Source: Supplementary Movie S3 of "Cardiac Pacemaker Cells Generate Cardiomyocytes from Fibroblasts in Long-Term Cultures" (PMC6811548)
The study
The authors isolate sinoatrial node cells (SANCs, the heart's pacemaker cells) from adult guinea pigs with collagenase and elastase, keep them at relatively low density in serum-containing medium for weeks, and study the cells in these cultures. The starting suspensions also contain atrial myocytes.

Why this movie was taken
To record changes in the shape of SANCs and their surroundings during culture. It is a single-panel, greyscale phase-contrast view (20x objective) with no fluorescent marker and no stated drug treatment, taken in a microscope incubator at 37 °C and 5% CO2. Images were captured every 30 min from 2 to 284 h after the start of culture; the movie may not show every one. The printed "Passage of time" clock reads 0 h 30 min in the first frame and probably counts from the start of imaging. Printed text names the sample "SA node", but no individual cell is labelled. No scale is stated for the movie. Individual beats cannot be resolved at this interval.

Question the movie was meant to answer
How do the cultured cells and the area around them change, if at all, over about 12 days?

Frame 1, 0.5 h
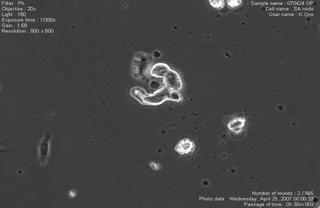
Sinoatrial node cells are the heart's pacemakers. In the intact node they fire without external stimulation: HCN "funny" current, calcium currents and calcium released from the sarcoplasmic reticulum drive each slow diastolic depolarisation, and gap junctions pass the impulse to neighbouring myocytes. They normally sit in collagen and elastin among fibroblasts, with atrial muscle at the border. Collagenase and elastase have stripped away that scaffold and many cell contacts, so the experiment asks whether these adult cells survive, reattach and remodel in serum, and what grows around them.

About 2.5 h after plating, if the clock started with imaging, the culture is sparse and has barely begun to adhere. The central curved, lobed structure is probably one or more myocytes still thick and weakly attached, since a bright refractile rim surrounds its granular cytoplasm; phase contrast alone cannot tell whether they are nodal or atrial, or how many are joined. The dim, granular body against it may be a dying cell that has lost its membrane integrity. Several rounded, highly refractile cells are either unattached or hypercontracted by calcium overload during isolation. One thin spindle cell lies flatter, possibly an early-attaching fibroblast or a slender nodal cell. Most of the dish surface is free to colonise.

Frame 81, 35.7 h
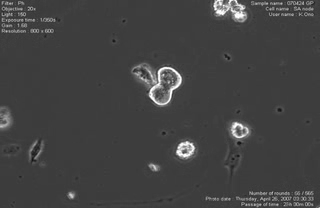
By about 27.5 h on the printed clock, the central myocytes have given up their elongated shape without spreading on the dish. They now look like two cells: each drew in its ends and thickened, the lower one fastest between about 4 and 9 h, and both were nearly spherical by 14 h. Cortical tension, unopposed by matrix or firm substrate adhesion, probably drives this as the sarcomeres lose their alignment. Adult cardiomyocytes in serum often round up before respreading. Their smooth rims suggest intact membranes. From about 24 h the border between them broadens and blurs, consistent with re-formed cadherin adhesion, though overlap or fusion cannot be excluded.

The rough, highly refractile cells stay rounded and have not spread, so they may be hypercontracted or dead. The spindle cell flattens, narrows again and shifts slightly, while other thin cells with long processes come and go, including one now beside a refractile cell. This motility favours fibroblast-like cells as the first colonisers. The granular neighbour has condensed but persists, leaving its viability uncertain.

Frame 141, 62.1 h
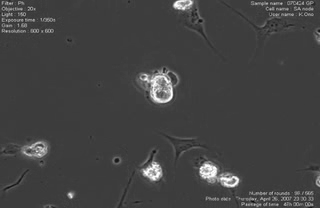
By about 47 h on the printed clock, the thin flat cells are dividing as well as migrating, so the non-myocyte population is already growing. One elongated cell, far from the myocytes, rounds up after about 38 h and is two touching daughters by 39 h; another, just below the myocytes, rounds after 45 h and is a pair by about 46.5 h, then flattens. This suits serum-stimulated fibroblasts better than adult myocytes.

The two central myocytes have meanwhile compacted into one ovoid. Their cleft persisted to about 37 h and was gone by 41 h. Cadherin adhesion enlarging the contact, with cortical tension, would probably do this; fusion remains possible. A thin fringe appears at the lower cell's base at about 34 h, perhaps a first lamella or a cell creeping beneath. The phase-dark protrusion on the upper side could be lamella or bleb. The granular neighbour has shrunk, which favours death.

Several refractile bodies seem to be cargo of the flat cells: one sat still until about 39 h and moved once a flat cell touched it. They are probably dead myocytes being towed.

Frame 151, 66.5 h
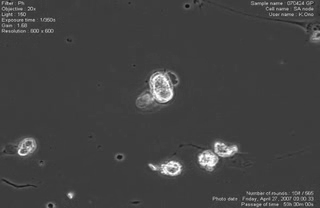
By about 50.5 h on the printed clock, migrating fibroblast-like cells are rearranging the rounded myocytes, while the central compacted body stays put and has not respread. The three-pointed flat cell below it draws out into a trailing tail within half an hour and heads for the refractile pair. As flat cells pass among these bodies, the one nearest the pair jumps toward it, leaving a small elongated fragment nearby, and the pair's outer member swings around its partner. Traction through transient adhesions probably moves them. This supports passive transport, but the bodies remain intact, so I see no engulfment.

Beside the central body, the pale neighbour slides down the flank in about 3 h, and its bright bead is no longer distinct at the end. This weakens my reading of it as merely a dead remnant: a small living cell may be crawling there, perhaps having carried debris, though passive displacement remains possible. The phase-dark protrusion persists without advancing, which argues against a spreading lamella.

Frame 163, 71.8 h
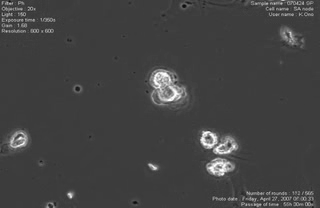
By about 55.5 h on the printed clock, the compacted central body has divided visibly into two lobes again. A waist forms over the first 2 h, the lower lobe becomes a distinct sphere by about 53 h, and a sharp cleft is present at the end. This weakens the fusion reading: the two myocytes probably stayed separate cells, pressed or overlapped together, and cortical tension is now rounding each one as their contact shrinks. Division seems less likely, given the earlier pair. The pale neighbour slips under the lower myocyte, and thin curved membranes then project from both sides of it. These could be that neighbour spreading, or the myocyte's own first lamellae.

The isolated refractile body leaves its fragment behind, joins the pair by about 54.5 h, then moves off with one partner while the other separates. A flat cell's process reaches the cluster and shortens meanwhile. Because the fragment stays fixed, local traction explains this better than general drift; I see no engulfment.

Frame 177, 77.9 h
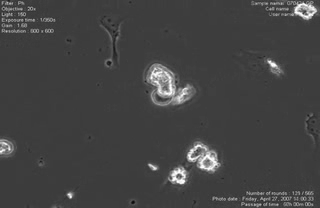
By 60 h on the printed clock, the central myocytes have re-compacted: the cleft is lost by about 57 h, leaving one granular, bean-shaped body. Last note's separation was therefore temporary; the contact probably loosens and tightens as cortical tension competes with adhesion, so fusion remains possible. The pale neighbour emerges from beneath the lower myocyte, then elongates beside it, so the membrane on that side was probably its own. The opposite fold stays attached as a smooth dome while granular cytoplasm draws away from it. This looks more like a persistent bleb, membrane lifted off the cortex, than a spreading lamella.

More polarised fibroblast-like cells cross the field, one trailing a tail to a small round body. The three refractile bodies string out around a dark, compact cell, regroup, then separate into a pair and a single one, with a thin cell stretched between them by 59.5 h. This strengthens the traction reading. Their increasingly beaded outlines suggest blebbing, but they remain intact, without visible engulfment.

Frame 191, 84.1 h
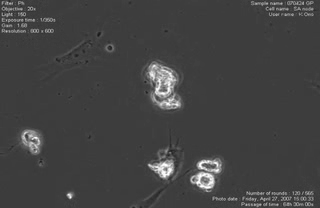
By 64.5 h on the printed clock, fibroblast-like cells are probably still moving the rounded cells, and one now makes its closest contact yet. A ruffled flat cell appears left of the bright fragment at about 62 h. Probably the same cell is above it by 64 h; half an hour later it overlaps the single refractile body, which has shifted against the fragment. Thin retraction fibres trail behind the flat cell, while its veil-like edge curves around the body. This could begin engulfment, but may only be crawling contact. The neighbouring pair separates, then stacks beside another cell's long process. One member's rim smooths and blebs reappear elsewhere, suggesting a contractile cortex and weakening my earlier view that these cells are dead, though rolling could mimic this.

The central myocytes remain compact without respreading. Their neighbour pivots beneath the lower pole and shortens as the dome narrows. That dome may be a bleb being displaced or, contrary to my last reading, part of the neighbour's own membrane.

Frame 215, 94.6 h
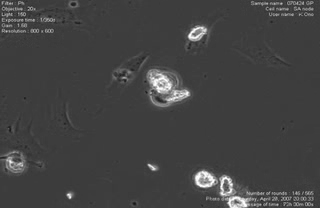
Fibroblast-like cells now appear to be hauling rounded cells over long distances. By about 73 h on the printed clock, the refractile body beside the fixed bright fragment has been carried away. A flat cell lies beneath it with processes on either side, then polarises behind it into a long trailing tail. The body crosses above the refractile pair in about 5 h and later lies below it. This clearly strengthens the traction reading. A second body arriving from the upper border separates from one flat cell and soon sits over another, so carriage seems reversible. The body at the left likewise rides over spreading processes, although it could be extending them itself. The bodies' outlines persist, so engulfment remains unproven.

The central myocytes still do not respread: their granular mass shortens and rounds, leaving a smooth fringe on the upper right flank from about 70 h, either a bleb or a thin lamella. The neighbour tapers outward while the phase-dark dome stays continuous with it, favouring the dome as the neighbour's own membrane. A granular flat cell touches the myocytes, then moves past without joining them.

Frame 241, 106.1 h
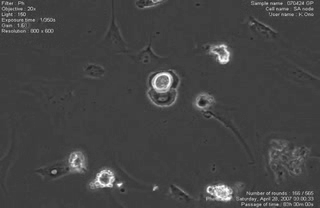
By 83 h on the printed clock, the central myocyte mass has contracted into a smooth, bright-rimmed sphere set in a clear, scalloped envelope. Most of this happens in the first two hours or so, when the neighbour also loses its outward taper; the arrangement stays nearly fixed from about 78 h. A granular, nucleus-like oval in the lower dome supports its being the neighbour, now pressed beneath the sphere. The upper envelope may be flattened cytoplasm, suggesting attachment, or membrane lifted off an injured, contracted core; I cannot yet tell which.

Fibroblast-like cells divide around it. One above the myocyte rounds at about 78.5 h and is a pair an hour later; a spindle cell below it becomes a close pair at about 82 h. The long-fixed fragment beside that second pair then shifts. Other flat cells redistribute rounded bodies: two rise from the lower cluster with processes beneath one at about 80 h, and one flat cell contains or carries a bright inclusion, possibly engulfed debris.

A wrinkled patch, absent at the start, is complete by about 74.5 h and then stays put. Such abrupt arrival favours a clump or collapsed cell settling from the medium.

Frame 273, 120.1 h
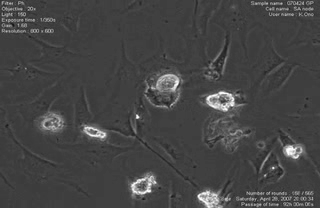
The central myocyte is probably starting to attach and spread after days of rounding. It stays a bright-rimmed sphere until about 90 h on the printed clock, then by 92 h flattens into a dimmer oval, while the envelope widens into a ragged, granular fringe and the lower lobe's smooth border breaks up. New adhesions pulling out thin cytoplasm would do this, favouring attachment over injury, although the neighbour or an underlying fibroblast could supply the fringe.

Fibroblast-like cells now occupy much more of the field, and division is probably one reason. Three rounded cells appear among them near 90 h; one is split into two dark halves, as in late mitosis, and soon afterwards flat cells occupy its place. Immigration probably adds more. A flat cell leaves its refractile neighbour with the bright inclusion still aboard, strengthening the case for engulfed debris.

The wrinkled patch, still until now, begins to move: from about 87 h it folds and shifts toward the myocytes as refractile bodies cross its edge. Cell traction probably drags this deformable remnant, since the central myocyte stays fixed.

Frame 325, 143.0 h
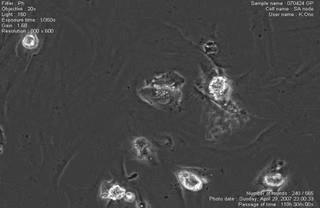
The central myocyte is now flattening onto the dish, which supports attachment over injury. By about 98 h on the printed clock, its bright sphere has become a granular polygon with one refractile crescent; the crescent is gone by about 107 h, and an angular, thin body remains in place at 119.5 h. New adhesions probably resist the cortical tension that kept it round. Bright granules gather along its upper margin, then along the seam with the upper lobe, perhaps lipid droplets or autophagic vacuoles from dismantled contractile material, or debris. I can no longer separate myocyte from neighbour.

The flat cells keep proliferating. One rounds at about 98.5 h, is two paired cells an hour later and then separates into long spindles; another shows a central plate, typical of metaphase, at about 110.5 h. Division therefore helps fill the field.

An isolated body, below and to the left, also dims and broadens from about 102 h, by spreading, breakdown or a cell covering it. Most others stay refractile, so recovery is uneven. Flat cells still pull the wrinkled remnant about: it compacts beside a refractile body by 115 h, then stretches beneath a taut process.

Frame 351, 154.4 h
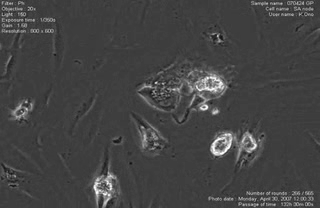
A second rounded cell is now probably spreading, so the recovery is no longer confined to the central pair. The granular body below and to the left of them, whose dimming was ambiguous in my last note, becomes angular, is triangular by about 127.5 h on the printed clock, and ends as a flat, tapered cell. New adhesions at its corners would explain this better than breakdown, although a fibroblast underneath could still shape it. I cannot tell whether it is nodal or atrial.

The central lower myocyte holds its place and sharpens into a pointed fan. A straight, bright seam separates it from the upper lobe until about 130.5 h, suggesting two cells in contact. By 132.5 h its granules lie throughout the cytoplasm and lacy material blurs the upper lobe, probably the wrinkled remnant pulled across as the refractile body shifts closer.

The ovoid refractile cell travels right and upward, trailing a long tail by about 125.5 h, so a migrating cell beneath probably carries it. Its intact outline argues against engulfment.

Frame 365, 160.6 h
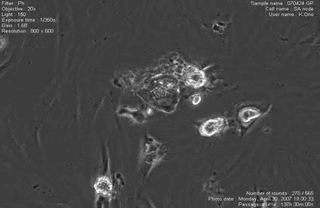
The spread central myocyte is giving up its polarity without losing attachment. It keeps its place and its lower edge, but the pointed left tip it still had at about 135.5 h on the printed clock is blunted by 138 h, leaving a thin granular polygon. Probably most adhesions hold while those at the tip release or are overlain: the lacy sheet first rises above the myocyte to a corner, then by the end reaches past its left side. That reach looks too active for a passively dragged remnant, so I now suspect a living ruffled cell contributes, though traction remains possible.

The hooked process near the refractile neighbour retracts within about an hour. That neighbour then rounds up with stiff spikes, probably retraction fibres, and shifts toward the myocyte.

The second spreading cell loses its upper point, rounds by 135.5 h, then extends a lower tail. This rapid repolarisation weakens my view of stable myocyte spreading; it may be a motile non-myocyte, or shaped by one beneath. The ovoid refractile cell gains a thin fringe, from its own lamella or its carrier.

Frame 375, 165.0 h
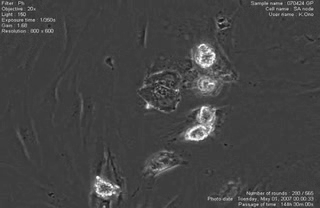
The central myocyte has kept its attachment while the lacy sheet crawled off it. By about 141 h on the printed clock the pointed left tip is visible again, so, correcting my last note, that tip had only been covered. As the sheet leaves, the upper lobe's smooth arc is exposed; the outline and granular centre barely move, suggesting settled adhesions.

The sheet first withdraws its left reach and heaps up above the myocyte, then gathers a bright core at its right margin, and by 144.5 h has a ringed, rounded centre with a thin angular extension farther right. This sequence favours a living migratory cell over a passive remnant. The small refractile body touches that core at about 141 h, lies just clear of it as an intact ring at 142.5 h, touches it again an hour later and is no longer separate at the end: possibly engulfment, though overlap is not excluded.

The spiked neighbour loses its spikes and moves upward. The two ovoid cells come together within a shared thin fringe, probably carried. The second spreading cell turns oval, then tapers as it shifts downward, further favouring a motile non-myocyte.

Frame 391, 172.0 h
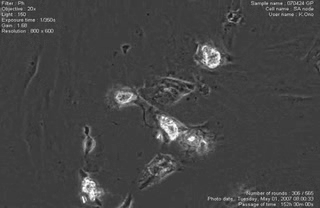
The central myocyte is remodelling its edges under traction, so my "settled adhesions" was too strong. Its polygon holds until about 147.5 h on the printed clock; by 152.5 h its lower margin has drawn in or been covered, and a long, straight upper edge converges on a right-hand point. Tension between a few remaining adhesions would produce that taut shape. Passing cells may add pull: the two ovoid cells part by 145.5 h, and one crawls past the lower margin to the myocyte's left, leaving a long strand toward its partner. Processes and retraction fibres surround both, so they could be motile cells themselves rather than cargo.

The ringed migratory cell flattens into a diffuse granular body and moves up to the upper refractile cell by 149.5 h. A similar cell lies beside the remaining ovoid by 151.5 h, but I cannot confirm its identity. The upper refractile cell gains an angular fringe, either its first attachment or a cell beneath. The second spreading cell again repolarises into a lower tail, consistent with a motile non-myocyte.

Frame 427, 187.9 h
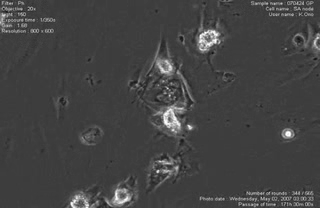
The central myocyte now spreads into a broad, thin disc, and its neighbours then pull that disc back into a polygon. Its lower margin is complete again by about 155.5 h on the printed clock, so, correcting my last note, it had more likely been covered than retracted for good. Between 158.5 and 164.5 h its pointed shape gives way to a rounded outline, and a nucleus-like oval shows through the flat cytoplasm, supporting a living, attached cell.

The lower ovoid cell moves up against this margin by 161.5 h and stays, suggesting adhesion, though I cannot infer electrical coupling. The left one holds until 167 h, then travels around the myocyte's border and sits above it by 171.5 h. Meanwhile a ruffled cell crosses the right margin, and the rounded outline is lost. Taut, straight processes now frame the myocyte, consistent with traction from these moving cells, and bright granules cluster at its centre, through vesicle or lipid accumulation or overlying debris.

The upper refractile cell loses its angular fringe by 158.5 h and regains one by 164.5 h, weakening the case for stable attachment.

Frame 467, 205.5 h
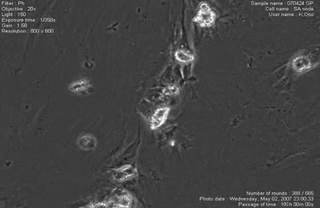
The central myocyte remains in place but appears to lose its broad, evenly spread shape as moving cells press over and pull at its margins. Taut strands frame it until about 189 h on the printed clock; by about 191 h its right border has faded and its granules spread obliquely, through local adhesion release, thinning or overlap. A ringed body appears over its left side near 185 h and is compact and bright by 189 h; about an hour later a small bright ring lies over the granules, and then a ringed body lies to their right. This stepwise shift favours one small cell crawling across the myocyte over a division, though overlap prevents certainty.

The upper ovoid cell moves away with stretched processes; the lower one turns but stays, supporting persistent adhesion. The upper refractile cell's repeated blebs suggest cortical contractility or injury without secure spreading.

The granular cell below joins the lower-left cluster, while a fringed cell enters at the right. The smooth round cell there elongates by about 174 h, then is gone by 178 h, through respreading, division or detachment.

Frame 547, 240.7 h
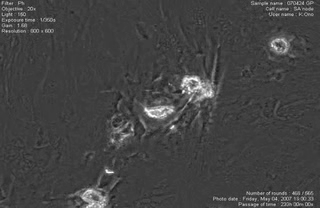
The rounded cells are being gathered toward the central myocyte, probably by traction from the flat cells around them, with cadherin adhesion holding those that meet. The upper refractile cell descends toward the upper ovoid, touches it by about 207 h on the printed clock, and the pair then moves down together. The granular lower-left cell also approaches. Fine, aligned texture now fills much of the background, consistent with a thin fibroblast-like layer and perhaps deposited matrix.

The last note's apparent loss of spread shape was temporary: a smooth, arched border frames the central granules again at 198 h and 205 h. A small ringed cell moves around this border between about 197 and 208 h and lies beside the granules near 210 h. From 212 h the granules thin out, and few remain by 233 h, through dispersal, digestion or, perhaps, removal by that cell. The margins also become hard to separate from neighbouring cells, so I cannot confirm the myocyte's identity. The lower ovoid rotates but stays, now over a taut, thin skirt, its own lamella or a cell beneath.

The smooth round cell at left is gone by about 214.5 h, detached, spread or overlapped. The fringed right-hand cell rounds up.

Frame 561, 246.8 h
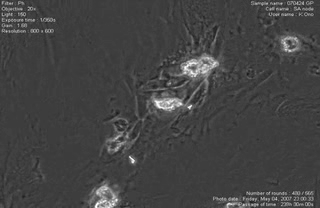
The rounded cells are now linked by a network under tension, and that network is pulling the upper pair outward. This corrects my last note: gathering toward the central myocyte is not steady. The pair's members draw side by side by about 233.5 h on the printed clock and form a tight figure-of-eight by 235.5 h, with a boundary still visible. That fits cadherin adhesion between separate cells, though electrical coupling cannot be judged. As the pair rises, long strands stretch from it around the lower ovoid cell and fibres fan out above it. Fibroblast traction would explain this, but some strands may be the pair's own processes.

The lower ovoid's smooth, arched skirt breaks up by 237.5 h while the ovoid shifts toward the pair, suggesting its lower anchorage released or thinned. A flat cell between it and the lower-left cluster narrows into converging strands by 239.5 h, connecting the two groups. Bright debris moves in the same direction, probably as passive cargo. The central myocyte's own margins remain unidentifiable.

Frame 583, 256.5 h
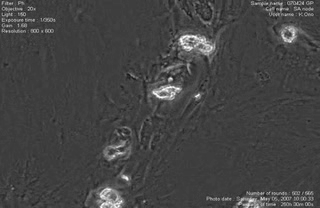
The tension network is coming apart, and the two groups it joined are separating. The upper pair keeps moving outward while the lower-left cluster shifts the opposite way, which further weakens the picture of steady gathering. The pair's own contact survives: its outer member swings downward, but the figure-of-eight stays joined, consistent with cadherin adhesion. The long strands between the pair and the lower ovoid are strong until about 243.5 h on the printed clock, then fade or draw back, leaving a short, curved membrane above the ovoid. Fibroblast-like cells probably released adhesions or retracted processes there. The ovoid's smooth lower skirt reappears by 245.5 h, so its earlier break-up was partly reversible.

Flat cells remain quick and motile. A branched cell with a long process crosses between the groups at about 248.5 h, and only thin edges remain there two hours later. A broad granular cell is visible above the pair by the end. The right-hand rounded cell acquires tapering extensions, its own lamellae or a carrier's, while the bright fragment moves toward the lowest pair, probably as cargo.

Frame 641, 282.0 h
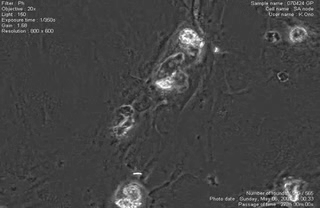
The two upper groups are drawing together again, so the separation in my last note was temporary. By about 265.5 h on the printed clock a forked process reaches from the lower-left cluster toward the ovoid, while the ovoid's arched membrane extends to the upper pair. Actomyosin pull through these contacts would close the gap, though fibroblasts beneath may supply the force.

Two long-refractile cells then change late. By about 273 h one member of the upper pair is a dim lobe beside its still-round partner. The ovoid keeps a closed outline until about 269 h, opens over the next four hours, and ends near 280 h as a bright remnant beside a thin lobe. A nucleus-like oval was already visible beside it at 265.5 h. Delayed spreading fits, but overlap, engulfment or breakdown by a flat cell does too.

The right-hand rounded cell loses its tapering extensions, and small round bodies lie nearby, possibly dying or rounded cells. After nearly 12 days, respreading remains uneven within a dynamic, mainly fibroblast-like layer; myocyte identity and beating cannot be judged.

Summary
Enzymatic isolation leaves cardiomyocytes without matrix or many cell contacts, so shape depends on cortical tension competing with new adhesions. Times are from the printed clock. At 0.5 h the central myocytes were lobed and bright-rimmed. They rounded by about 14 h, then repeatedly compacted and separated (41–57 h), without spreading, and were drawn into a sphere by about 75 h. Flattening began at about 92 h. By 119.5 h they formed a thin granular polygon, and around 160–167 h a broad cell with a nucleus-like oval, probably held by new adhesions. From about 212 h its margins merged with neighbouring cells and I lost its identity.

Meanwhile, thin, motile, fibroblast-like cells filled the initially sparse field by division as well as migration: cells rounded up and became pairs at about 39, 46.5, 79.5, 82 and 99.5 h, and one showed a metaphase-like plate at 110.5 h. Their traction probably carried rounded cells about, made and broke strands between them (233–251 h), and drew groups together again by the end. Many rounded cells stayed refractile; a few may have spread late.

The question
The cultured cells changed greatly: elongated or lobed myocytes rounded, stayed rounded for roughly three days, then at least one probably reattached and spread. The surroundings went from sparse and mostly empty (0.5 h) to crossed by motile flat cells (60 h), then to a textured, probably fibroblast-rich layer with clustered rounded cells (about 280 h). The fraction of background showing cell texture was about 0.1–0.15 through 60 h, near 0.6 at 92 h and about 0.8–0.9 after 233 h, a rough index since focus also affects it. The 0.5, 60, 119.5 and 164.5 h frames show the central sequence.

The movie answers the question partly. Changes in shape and surroundings are clear, but it is one unlabelled field. It cannot separate nodal from atrial cells, prove which cells are fibroblasts, or show whether any myocyte kept beating.

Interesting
1. Spreading came after days of rounding, and unevenly. Adult rat ventricular myocytes in serum also degrade sarcomeres and round within about 48 h before rebuilding them (PMC7353499); nodal cells may do likewise, or wait for matrix from the dividing flat cells. I am fairly sure of the delay, not its cause. HCN4 and α-actinin staining at several times, with and without fibronectin or an antimitotic drug, would test this.

2. Rounded cells moved long distances with flat cells beneath or against them; one lay still for about 39 h and moved once a flat cell touched it. Fibroblasts could thus set which myocytes meet. Transport is likely, though some bodies may crawl. Fibroblast-restricted membrane label, a myocyte label and traction-force imaging, then blebbistatin restricted to fibroblasts, would separate these. Calcium imaging could test whether joined myocytes couple.

3. A flat cell carried a bright inclusion (seen by about 83 h and still aboard after it left its neighbour), and a small body disappeared at a ringed migratory cell's core (by 144.5 h). Fibroblasts or macrophages may clear dead myocytes. I am unsure, because overlap looks similar. pHrodo-labelled myocytes, annexin V and CD68 or vimentin staining would test it.

